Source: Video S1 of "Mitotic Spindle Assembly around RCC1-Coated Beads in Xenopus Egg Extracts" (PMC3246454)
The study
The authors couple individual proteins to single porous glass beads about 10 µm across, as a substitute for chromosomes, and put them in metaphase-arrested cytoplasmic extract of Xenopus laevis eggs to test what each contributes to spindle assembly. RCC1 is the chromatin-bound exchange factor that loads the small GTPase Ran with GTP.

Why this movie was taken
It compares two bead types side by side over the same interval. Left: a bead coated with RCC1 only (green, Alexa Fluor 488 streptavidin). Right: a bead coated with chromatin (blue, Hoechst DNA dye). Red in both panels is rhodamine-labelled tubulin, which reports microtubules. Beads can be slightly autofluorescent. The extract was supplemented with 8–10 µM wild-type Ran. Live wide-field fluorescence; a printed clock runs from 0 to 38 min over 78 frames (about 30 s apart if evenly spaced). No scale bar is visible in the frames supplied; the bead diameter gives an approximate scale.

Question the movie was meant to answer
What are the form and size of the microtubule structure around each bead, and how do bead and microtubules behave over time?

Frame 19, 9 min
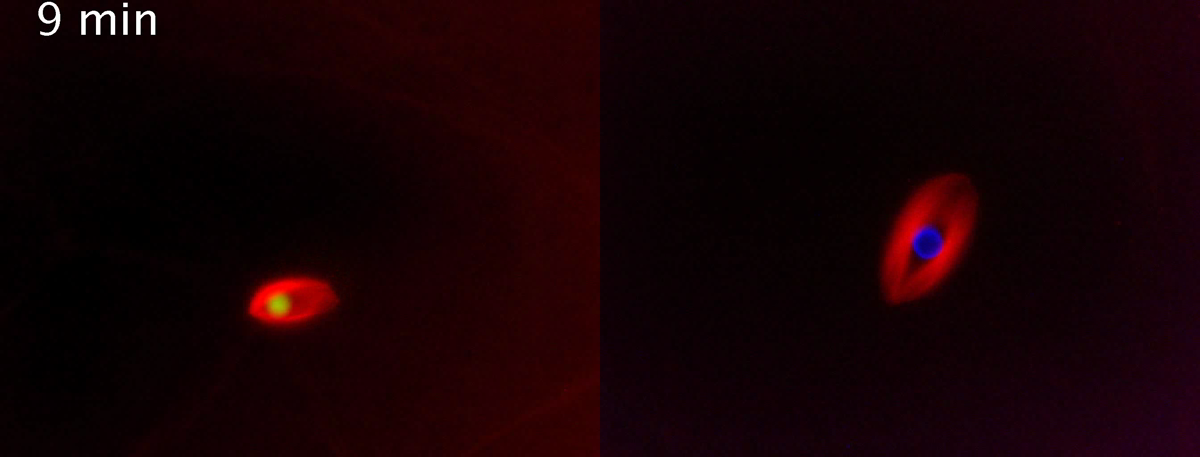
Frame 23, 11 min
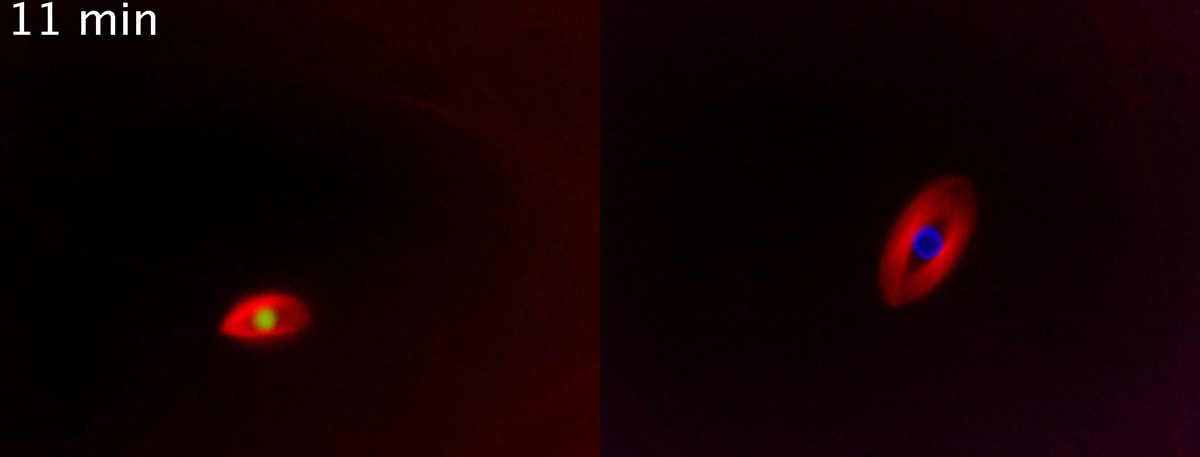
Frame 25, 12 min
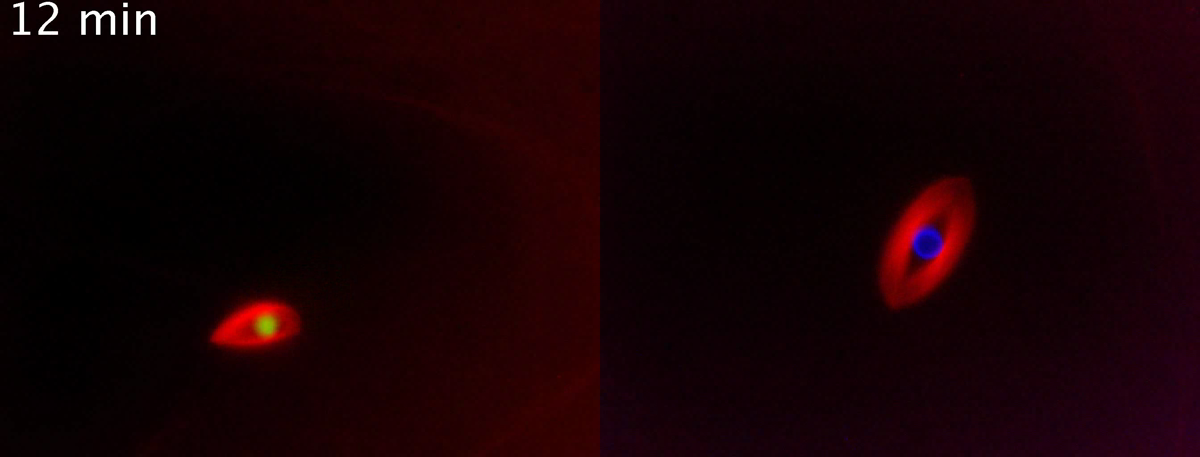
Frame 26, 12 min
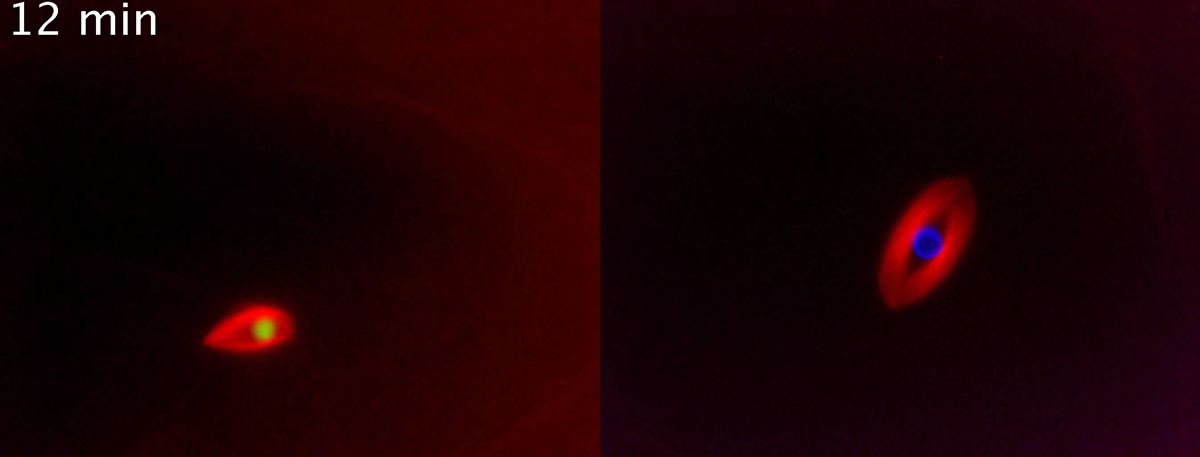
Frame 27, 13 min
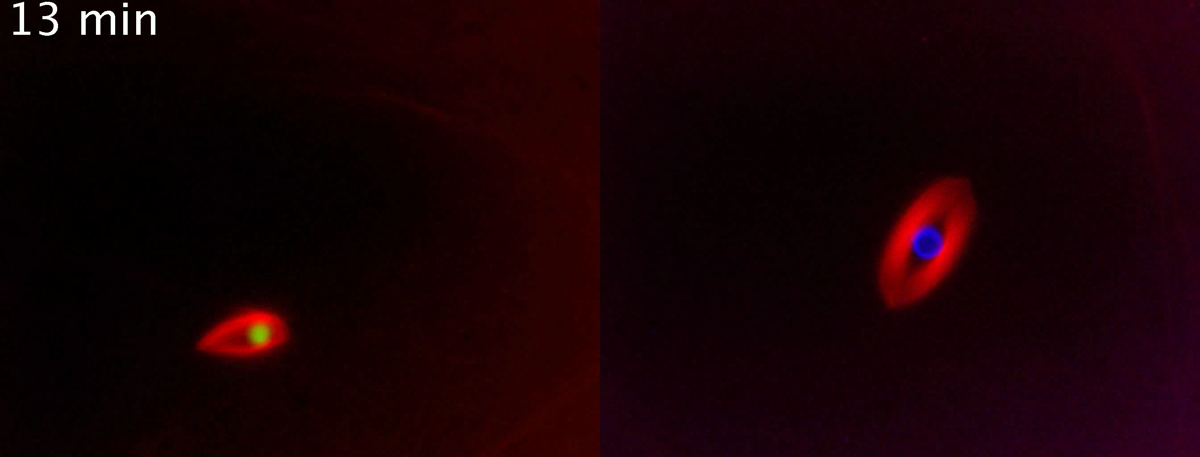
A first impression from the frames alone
The RCC1 bead repeatedly moves away from the tubulin-rich half of its own spindle. Seen: from about 10 min, the half behind the moving bead is or becomes the brighter one, and the balance flips around each reversal (clear at 11-12, 16, 20, 24 and 37-38 min, weaker near 33 min). Established: RanGTP made at RCC1 promotes microtubule nucleation and stabilisation. Inference: microtubules growing or sliding outward behind the bead may push it. Simple pulling by dynein along the denser half ahead predicts the opposite bias. Other readings remain open: the bead could ride plus-end-outward flux, or moving could itself thin the half ahead. The background does not explain why the bead runs from its own microtubules.

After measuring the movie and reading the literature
Oscillating bead leaves its spindle's denser half behind
In two movies, a bead that shuttles end to end inside a microtubule spindle travels away from the half with more microtubules in nearly every crossing, and the imbalance shrinks and flips around each turn; whether the microtubules push the bead or simply fill in behind it was not tested.

What causes the motion is untested here; what is seen is its timing. In Video S1 a bead carrying only RCC1 shuttles between the poles of its small spindle. In 8 of 8 complete sweeps the half behind it holds more tubulin at maximum speed. The incomplete first sweep goes against this: the bead moved before any imbalance appeared. One of the eight is marginal.

Over frames 19-78 the imbalance opposes bead velocity with r = -0.95 and does not follow bead position (0.13); it grows while the bead is off-centre. It is small at the turns, median 0.03 against 0.18 at maximum speed. At fast, unsaturated frames the trailing polar cap is 1.6 times the leading one. A synthetic spindle with equal halves gives no such correlation, and an implanted imbalance is recovered. Saturation and focus do not explain it.

With EB1 on the bead it repeats in 11 of 12 sweeps. A second RCC1 bead is weak: 6 of 8 sweeps, r = -0.28 raw and -0.66 after high-pass, with no difference between turns and peaks. Chromatin and R203K beads hardly move and show no cycle, although slow negative correlations remain (-0.43 and -0.61). In the monopolar movie the bead creeps beside dense microtubules for about five minutes, then runs from them.

The simplest account is delayed-feedback pushing: the half near the bead fills, then drives it out. But the direction of cause is open. Past imbalance predicts velocity about as well as past velocity predicts imbalance in two movies; in the weak third only velocity predicts. The lag wanders from imbalance leading by one frame to lagging by 0.4. Microtubules filling in behind the bead within one 30 s frame is therefore a serious rival, and growth cannot be separated from sliding. Pulling by the denser half ahead has the wrong sign.

The source paper already proposes that growing plus ends push the bead from pole to pole. Its figures, all opened, plot bead position and spindle length but not the imbalance. The closest other opened paper finds a modest growth bias on trailing kinetochores. What is left as new is the measured sign and phase in these movies. Tubulin speckles, EB1 comets and dynein or kinesin-5 inhibition, at a few seconds per frame, would decide between the accounts.

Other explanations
1. Motion sets density within about one frame (microtubules fill in behind or are lost ahead): about 30%. For: near-zero lag, slight late lag of A, motion before asymmetry in the first sweep, S4-left prediction test. Against: S2 build-up precedes fast motion. A slow, accumulating version would make A oppose position; not seen (r = 0.13).
2. Sliding antiparallel microtubules or flux carries or pushes the bead: about 12%. Tubulin intensity cannot separate it from growth. R203K beads, expected to bind microtubules, stay still (Fig 4B), which is not decisive.
3. Dynein-like pulling in proportion to the denser half ahead: under 3%; wrong sign in 8 of 8 complete S1 sweeps and 11 of 12 in S5. Pulling that is stronger in the sparser half, or thins it, is not excluded.
4. Geometry or dilution: under 2%; predicts A in phase with position. Synthetic control r(A,v) = 0.06.
5. Tilt, focus, saturation, scaling or drift: under 3%. Three-dimensional tilt cannot be fully excluded in wide field.

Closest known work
Nearest: PMC3246454 (source, opened): same beads, same proposed pushing. Left as new: the measured half-to-half imbalance, its sign in 8 of 9 and 11 of 12 sweeps, and its quadrature with position.
PMC4457160 (opened in passages): EB3 about 12% higher on kinetochores moving away from their pole, with bursts mainly on the trailing sister; speed did not depend on EB3. Same: growth bias behind a moving object in a two-sided spindle. Differs: attached fibres, small bias.
PMC2664963 (opened in passages): DNA beads in mouse eggs stay at the metaphase equator and move poleward in anaphase by dynein. Differs: no oscillation, opposite force.
Not opened, abstract openings only: PMC4742958 and PMC9364240, PMC3486854. Ten searches gave no paper relating half-spindle tubulin to bead velocity; open papers, titles and abstracts only.

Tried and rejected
Summed tubulin per half: mixes bead exclusion and geometry with density. Static position-dependent gradient as source of A: rejected, A is in quadrature with position. Slow front-loss caused by motion: wrong phase. Focus and saturation: not supported. Prediction test for direction of cause: inconclusive, and against A driving v in S4 left. Windowed lag: no stable lead of A. Doubling of c with stable k: suggestive only, since display scaling changes between frames. S4-left frames 69-100: tracking fails.

